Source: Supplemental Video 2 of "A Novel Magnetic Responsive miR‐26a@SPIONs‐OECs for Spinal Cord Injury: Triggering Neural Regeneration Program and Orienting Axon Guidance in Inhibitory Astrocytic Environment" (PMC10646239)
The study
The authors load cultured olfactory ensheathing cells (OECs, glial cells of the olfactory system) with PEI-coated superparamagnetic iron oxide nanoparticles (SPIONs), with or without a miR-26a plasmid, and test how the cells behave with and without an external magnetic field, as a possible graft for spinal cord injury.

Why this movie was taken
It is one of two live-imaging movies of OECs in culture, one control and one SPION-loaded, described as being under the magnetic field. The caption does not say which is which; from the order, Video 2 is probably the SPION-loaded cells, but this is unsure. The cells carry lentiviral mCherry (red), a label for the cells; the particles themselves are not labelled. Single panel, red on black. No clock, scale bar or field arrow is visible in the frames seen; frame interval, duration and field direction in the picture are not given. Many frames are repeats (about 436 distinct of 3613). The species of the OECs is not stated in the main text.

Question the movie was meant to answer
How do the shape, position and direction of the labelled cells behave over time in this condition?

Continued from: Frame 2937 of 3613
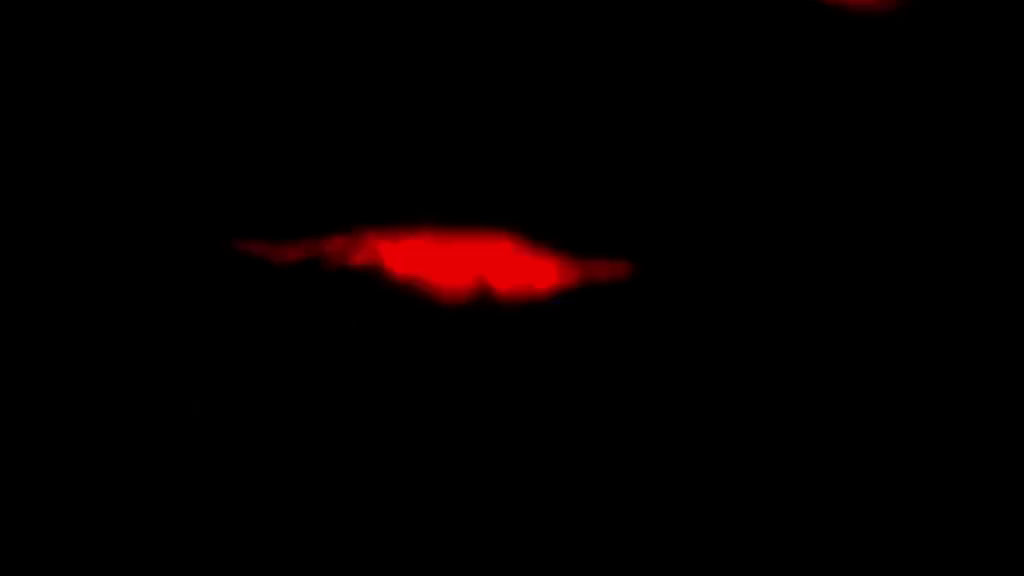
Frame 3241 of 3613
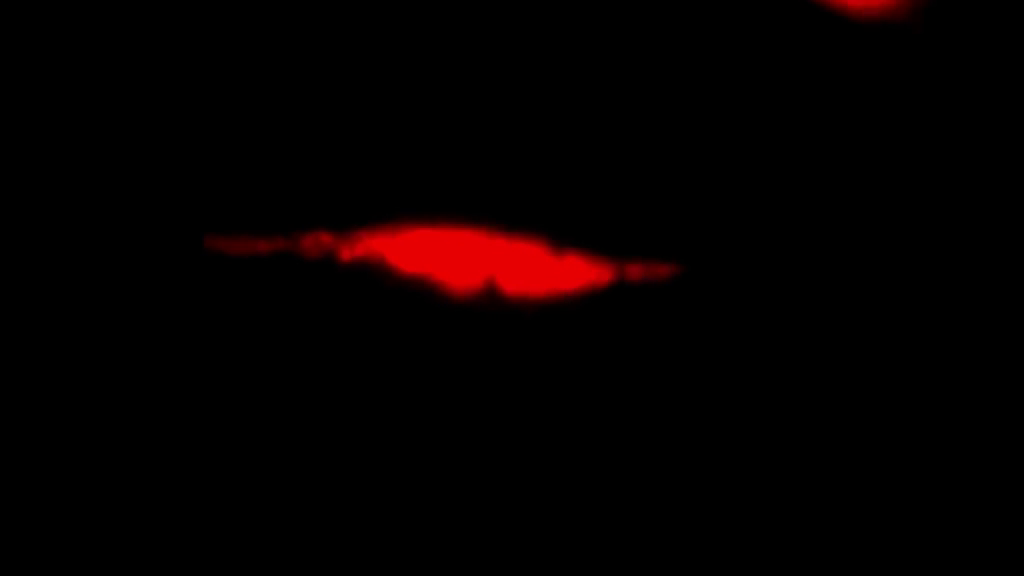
The OEC resumes stretching at both ends and lengthens by roughly a fifth, so the stable elongated state I suggested was only a pause. The process nearer the neighbour advances steadily, while the opposite stalk reaches outward mainly early and then slows. The notch in the lower margin moves only slightly, toward the advancing side, so the body is being drawn out more than carried along.

The lobe nearer the neighbour advances about as far as its process tip, narrowing into a cone with a small shoulder on its upper flank. Actin protrusion and new adhesion probably lead, with cytoplasm following under actomyosin tension. The stalk becomes a thin thread beyond a more distinct swelling, as expected of a process stretched unevenly; the swelling cannot be read as particles.

The neighbour brightens, so saturation exaggerates the body's filling, but the tips separate too far and too progressively for that alone. The elongation has a clear axis, yet whether the magnetic field sets it remains unknown.

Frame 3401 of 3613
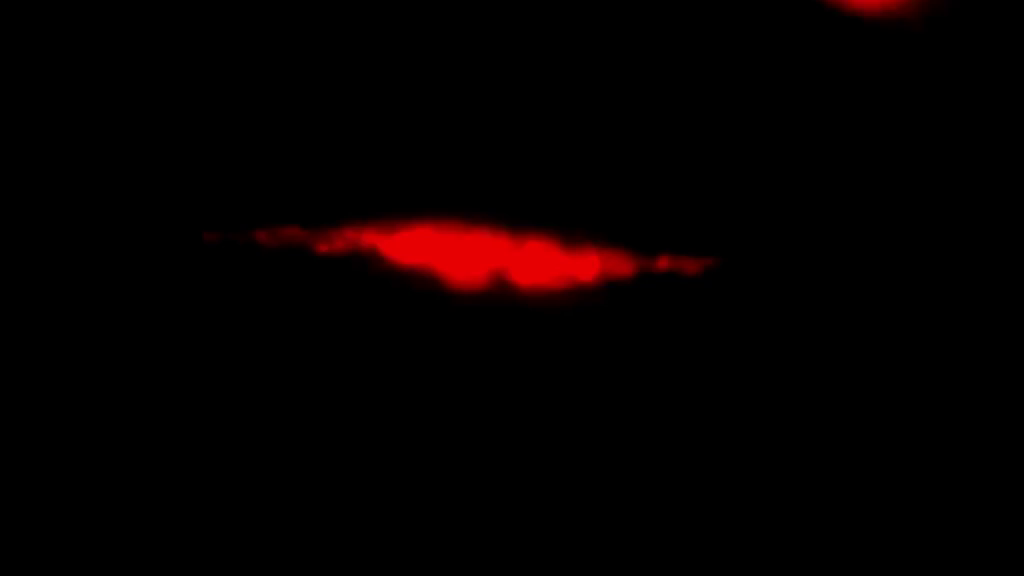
The OEC keeps stretching in both directions from a nearly stationary body. The process nearer the neighbour advances by several percent of the cell's length, about half of it in a late run of steps, while the notch shifts about 2% the same way. The neighbour shifts by almost as much, so that small body movement may be shared displacement of the field or substrate. At the opposite end, the stalk's swelling and the small knot at its base move away from the body, faster in the second half, which argues against rear retraction. The swelling is probably cytoplasm carried outward as the stalk is pulled or flows along itself. The outermost thread fades, as a thinning process would, although it may instead be losing cytoplasm.

The thread seems to end at the field edge, so the slowing I reported for this stalk last time may only reflect clipping.

The saturated core shrinks to rounded lobes with a dimmer cone in front, while the neighbour's brightness changes only slightly. Cytoplasm is therefore probably spreading from the body into both processes, though a small focus change could contribute. Opposed displacements fit elongation under two-ended traction, not a one-way pull; alignment with the field remains untestable.

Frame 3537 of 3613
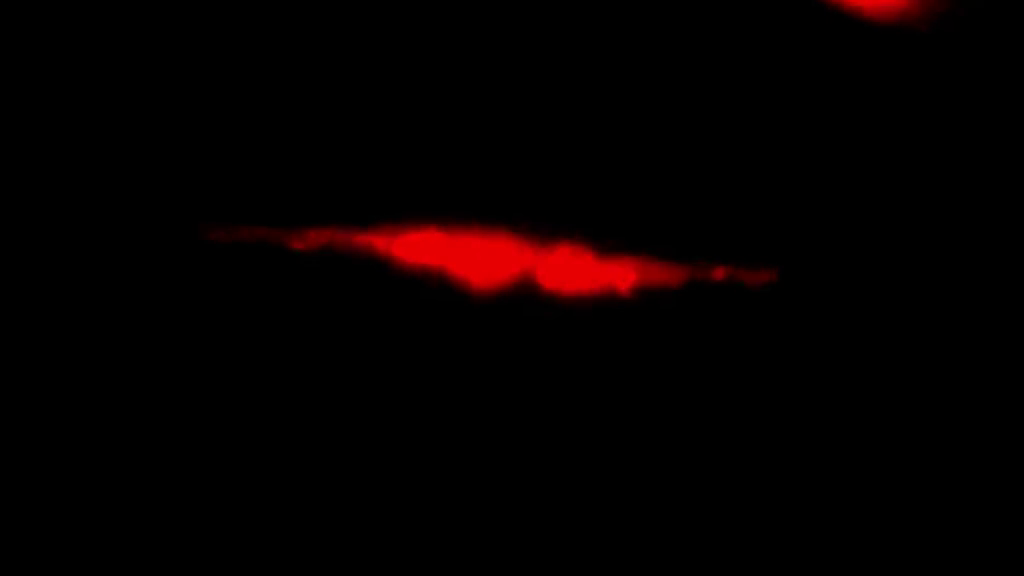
The OEC is being pulled out from both ends, and its body has begun to yield at the middle. Little moves at first; then both processes extend in matching steps, the leading tip advancing by roughly a tenth of the cell's length while the opposite stalk's knot moves outward less than half as far. The lobe nearer the neighbour follows much further than the other, so the cleft between them moves and deepens from both margins. This graded displacement suggests stretching along the whole axis, probably by traction at adhesions on both tips, with the front now stronger.

A still mCherry-positive waist joins the lobes, but the deepening cleft makes two attached cells drawing apart more plausible than before. The outermost thread becomes continuous again, so its earlier fading was not loss of the process.

The neighbour edges slightly the same way, so shared movement may explain part of the rear lobe's small shift, but not the opposed extension. Any magnetic contribution remains unresolved.

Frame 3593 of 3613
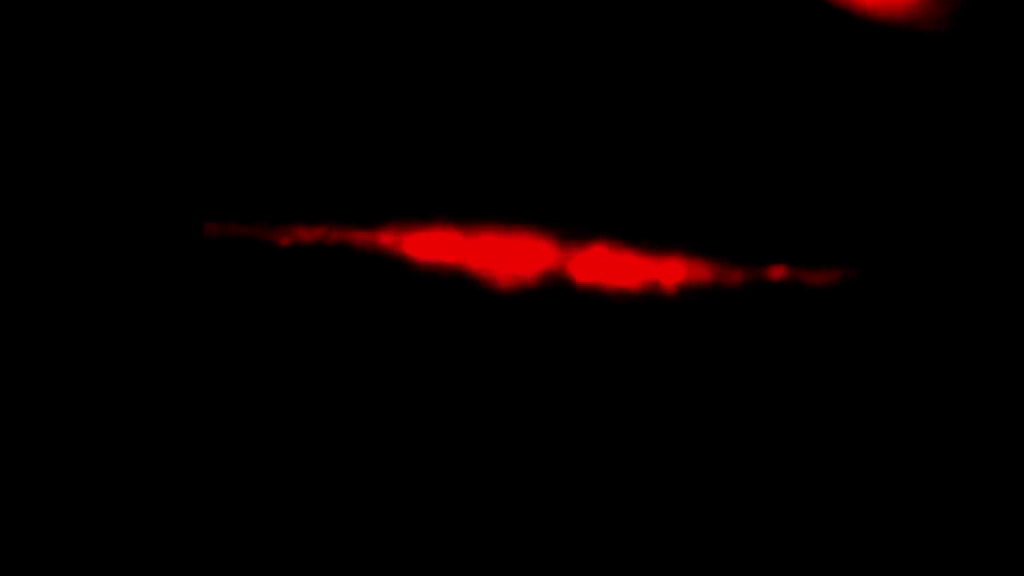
The OEC now lengthens mostly through its leading end, and its body is starting to be drawn along. The process nearer the neighbour advances by more than a tenth of the cell's length in small steps, about half of it in the last one, which may be a sampling gap. Displacement falls off from that tip through its bead to the cleft and rear lobe, while the knot on the opposite stalk still moves slightly outward. This gradient fits strong traction in front against a rear that remains attached. The distance from bead to tip also grows, so the process is probably extending at its tip or thinning under tension.

Both lobes elongate and flatten, and the waist between them dims and widens slightly without breaking, so one strained cell and two parting cells both remain possible.

Both of the neighbour's visible margins move the same way, the far one about twice as far as the near one. That suggests spreading combined with a small displacement, either its own or shared with the whole field, which could account for part of the OEC's body movement but not for its advancing tip. One clipped neighbour and an unknown field direction cannot show magnetic guidance.

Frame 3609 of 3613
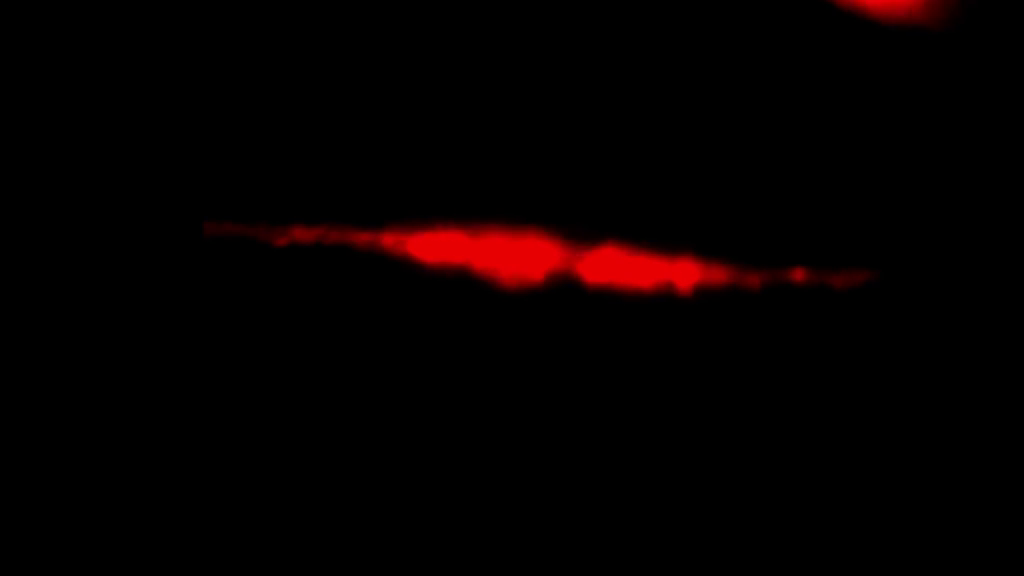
The OEC is still being stretched along its axis, with the pull strongest toward the leading end. The leading tip and its bead advance by about 3% of the cell's length, mostly in one step, and then hold. The front lobe moves less, and the cleft and rear lobe less again, while the knot on the opposite stalk shifts slightly outward. This fits frontal traction drawing cytoplasm forward against a rear that still adheres.

Bead and tip now move together, so the lengthening lies between bead and body. This gives no further support to the tip growth or thinning I suggested last time. The waist widens and dims a little but stays mCherry-positive, so one strained cell and two parting cells both remain possible.

The neighbour edges the same way by roughly as little as the rear lobe, so shared movement could explain the rear lobe's shift but not the much larger advance of the tip. Near the movie's end, the compact cell has become a long spindle with far more elongation than travel. Without the field direction or a confirmed condition, that shape cannot be credited to the magnet.

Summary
Olfactory ensheathing cells are migratory glia that change shape by balancing actin protrusion, adhesion and actomyosin tension. Through about frame 1353 this OEC stayed compact and crept slightly toward its blunt end. By frame 1809 it was extending at both ends, and from frame 2009 the end nearer its neighbour led. The jump at frame 2017, when both cells dimmed together, is probably a recording gap, and the foreign view at frame 2921 was a brief stray picture. Between frames 1353 and 2777 the body's long axis also turned by about fifteen degrees, then held.

By frame 3609 the cell was a thin spindle about four times its starting length, a minimum because the field edge cuts off the rear process. The tips moved in opposite directions, which fits traction in front against a rear that still adhered. The lobes moved apart around a deepening, still mCherry-positive waist. Per frame, the leading tip ended more than ten times faster than around frames 2031 to 2800. The neighbour sped up too, by less, so wider spacing of the pictures in real time may contribute.

The body also travelled: its signal-weighted centre moved nearly one starting cell length forward. The neighbour moved about a third of that length the same way, so roughly half a cell length remains if that shift was drift. Both cells brightened. Focus or exposure explains the abrupt changes, but accumulating mCherry could add to the slow rise. Saturation exaggerated fullness, but not the opposed tip movements.

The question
Partly answered. This cell changes from compact (frames 1 and 1353) to bipolar (frames 2777 and 3241) to a long spindle (frame 3609). Its position shifts modestly toward one end, while the leading tip travels more than two starting cell lengths. Its direction becomes steady after the axis turns. In the companion movie (Supplemental Video 1), one OEC also starts compact and elongates, but then broadens into a triangular cell less than twice as long as wide.

The movie does not show whether the magnet or particles cause this. In other work, magnetized OECs gathered toward a magnet [PMC3709706] and magnetized Schwann cells lined up parallel to the force [PMC5368970], so a steady axis would be expected of loaded cells. Yet bipolar and flat shapes both occur in ordinary OEC cultures [PMC6297255], so one cell per movie cannot decide it. The condition is uncertain, the field direction unknown and the particles unlabelled. Without a clock or scale, speed cannot be given in real units.

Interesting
1. The two lobes, present in frame 1, more than double their spacing by frame 3609 and keep only a narrow, dim waist. This could be one strained cell, a late-separating daughter pair or two touching cells. The separation is clear; its identity is uncertain. Nuclear and membrane labels would distinguish these, and photobleaching one lobe would test cytoplasmic continuity.

2. Swellings form along both processes (frames 2777, 3241 and 3609). They could be cytoplasm moving outward, adhesion sites or tension-driven beading, perhaps containing endosomes. I am fairly confident they are real but unsure of their cause. Labelled particles, a paxillin reporter and myosin inhibition would separate these options.

3. The neighbour's visible margins shift the same way as the OEC's leading end, its far margin more, and almost all of this comes after frame 2009. This could be spreading, a shared bias or drift; confidence in the cause is low because it is clipped. Fiducial beads, wider fields and reversal of a known field, with unloaded controls, would test this.

